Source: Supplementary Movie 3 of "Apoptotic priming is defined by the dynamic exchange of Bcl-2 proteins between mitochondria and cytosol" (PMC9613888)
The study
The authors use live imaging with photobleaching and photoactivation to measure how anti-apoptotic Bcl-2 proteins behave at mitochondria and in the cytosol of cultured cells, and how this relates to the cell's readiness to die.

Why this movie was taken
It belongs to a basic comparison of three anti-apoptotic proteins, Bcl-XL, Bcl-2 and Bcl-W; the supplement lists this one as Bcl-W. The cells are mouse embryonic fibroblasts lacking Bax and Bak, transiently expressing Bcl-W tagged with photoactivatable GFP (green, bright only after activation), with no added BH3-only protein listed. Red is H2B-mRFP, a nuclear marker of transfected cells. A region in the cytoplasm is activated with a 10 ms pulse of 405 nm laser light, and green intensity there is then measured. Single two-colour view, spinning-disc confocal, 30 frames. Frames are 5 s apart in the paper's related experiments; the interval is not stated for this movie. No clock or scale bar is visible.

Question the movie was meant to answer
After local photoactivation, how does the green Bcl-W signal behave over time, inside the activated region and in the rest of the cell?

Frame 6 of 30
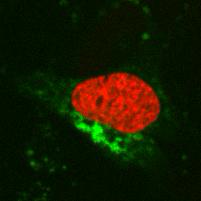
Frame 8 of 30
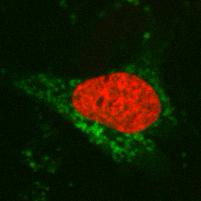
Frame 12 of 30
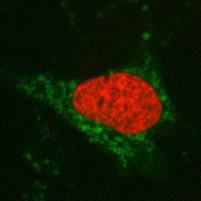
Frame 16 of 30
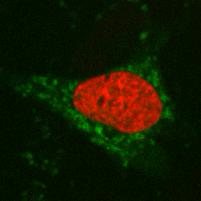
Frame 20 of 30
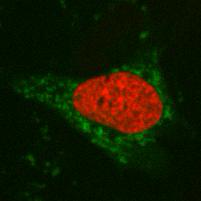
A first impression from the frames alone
Bcl-W-like signal enters the nucleus at once and stays level while the patch loses most of its signal. Frames: the nucleus gains PA-GFP signal across its whole area in the first frame after the pulse and keeps it to the end, although the patch fades strongly. Knowledge: glare from the patch should fade with it. Inference: a soluble pool that can enter the nucleus is likely. Its constancy is what linear exchange already at steady state predicts: total activated protein is conserved, so the free share stays fixed while the bound share moves between mitochondria. That would make the nucleus a convenient readout of free Bcl-W. Free PA-GFP fragments, or signal from above and below the nucleus, remain possible.

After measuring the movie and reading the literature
Soluble Bcl-W is probably in the nucleus too
In the one cell filmed, when a spot of tagged Bcl-W beside the nucleus is switched on by light, the whole nucleus glows within one frame and keeps a nearly fixed share of the glow while the spot loses three-quarters, probably because some of this mitochondrial survival protein is dissolved in the nucleus.

Bcl-W is a survival protein that sits loosely on mitochondria. In this movie a patch of cytoplasm beside the nucleus is switched on and the label spreads. The first reader saw the nucleus light up and stay lit.

Four tests that would settle the cause cannot be done here: sections through the nucleus, a blot for free tag, activation inside the nucleus, and blocking nuclear transport. What follows is one cell.

The brightness change is real in that 1 of 1 Bcl-W movie. The nuclear interior rises from 19.4 to 32.2 in the first frame after the pulse and peaks one frame later. The patch then falls to 24% while the nucleus keeps 21-23% of all new green. The slow 12% nuclear decline is close to the decline in total green and in the red marker. The small dark spot could not be confirmed.

Glare is unlikely to be the main source. Outside the cell at equal distance almost nothing is gained, and 0 of 5 other movies reach the same strength: 0.3-1.9% of patch brightness against 7.4%. Out-of-focus mitochondria do not fit: those on the right are under 40% filled when the far nucleus is about 85% filled. In Fig S1A a resting GFP-Bcl-W cell has a diffusely bright nucleus with dark nucleolus-like areas. A soluble nuclear pool is therefore probable, about 65%.

Some results weaken this. The other untreated paGFP-Bcl-W cell, in Fig 2B, has only a faint nucleus. The diffuse lamella fills more slowly than the nucleus. The near side of the nucleus stays brighter, so part of it is blur. Nuclear and patch brightness correlate at 0.71. A roughly flat nuclear share also occurs with Bcl-XL plus Noxa, and not with Bcl-XL alone, so flatness by itself says little about mechanism.

'Enters at once' is not shown. The drawn square touches the nuclear edge, so protein already there may have been lit; quick passage through pores is possible too. A constant share fits steady exchange, but equally a separate nuclear pool. Cleaved tag is not excluded, and the full-length blots were not viewed.

The source paper reports a soluble fraction, measures the patch only, and shows the nuclear signal without describing it. Loose attachment of Bcl-W is known. What remains is a number for one cell: ordinary, probably real and unremarked.

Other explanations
(a) Direct lighting of nuclear protein by the pulse, then spread inside the nucleus. This is a rival to 'enters', not to a nuclear pool. The drawn square touches or slightly overlaps the nuclear edge, and the slow lamella fits; against, 0 of 391 half-maximum patch pixels lie in the nuclear mask. About 50% that it contributes substantially. Rapid entry is also possible: PMC9437005 quotes ~300 molecules/s per pore for a ~50 kDa GFP dimer at 5 uM; with an assumed 2,500 pores and 600 fL that is seconds (inference). (b) Cytosolic haze above and below: fits the instant rise and level signal; against, nucleolus-like shadows in Fig S1A, a different cell. About 15% as main source. (c) Patch glare: should fade with the patch and be strong for Bcl-2 and tBid, and is neither; it probably adds to the near side. Under 5% as main source. (d) Cleaved free PA-GFP: the cropped blot in Fig 1C shows one main Bcl-W band but is GFP-Bcl-W in other cells and may not reach 27 kDa; about 20%. (e) Colour crosstalk or codec: no such step in the Bcl-XL+tBid movie with similar red; under 3%. (d) can hold together with (a).

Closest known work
Nearest: PMC9613888 (source, opened): same cell and protein; soluble exchange reported and nuclear signal visible in Figs S1A and S1B. Left as new: only the numbers for one cell (nuclear share 21-23%, set within a frame). PMC7174325 (opened), Bcl-w review: loosely attached to mitochondria until BH3-only binding tightens it; same weakly held pool, no nuclear pool in the passages read. PMC10168309 (opened): Bcl-xL carried into the nucleus by CtBP2; related protein, carrier mechanism. PMC9437005 (opened): graded passive pore crossing, ~50 kDa can cross; general rule, no Bcl-W. PMC4735924 and PMC5864878: openings seen only in search. Searches 22, 24, 30 and 37 returned no live-cell report of nuclear Bcl-W; this is a limited search.

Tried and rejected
Glare (outside-cell profile and other movies); out-of-focus mitochondria (time course); clipping and duplicate frames; patch extending into the nucleus (0 of 391 pixels, a check, though the drawn square touches it). Inconclusive: the upper-left edge profile rises gradually (8 at the rim to 13 inside) and does not separate nucleus from haze; the dark spot is too small and noisy; nuclear green correlates weakly and negatively with red texture (-0.18), not interpreted; total brightness cannot test conservation closely because of bleaching and 8-bit compression. Bcl-XL is a counter-case for constancy: its nuclear share falls 12.2 to 8.5%.

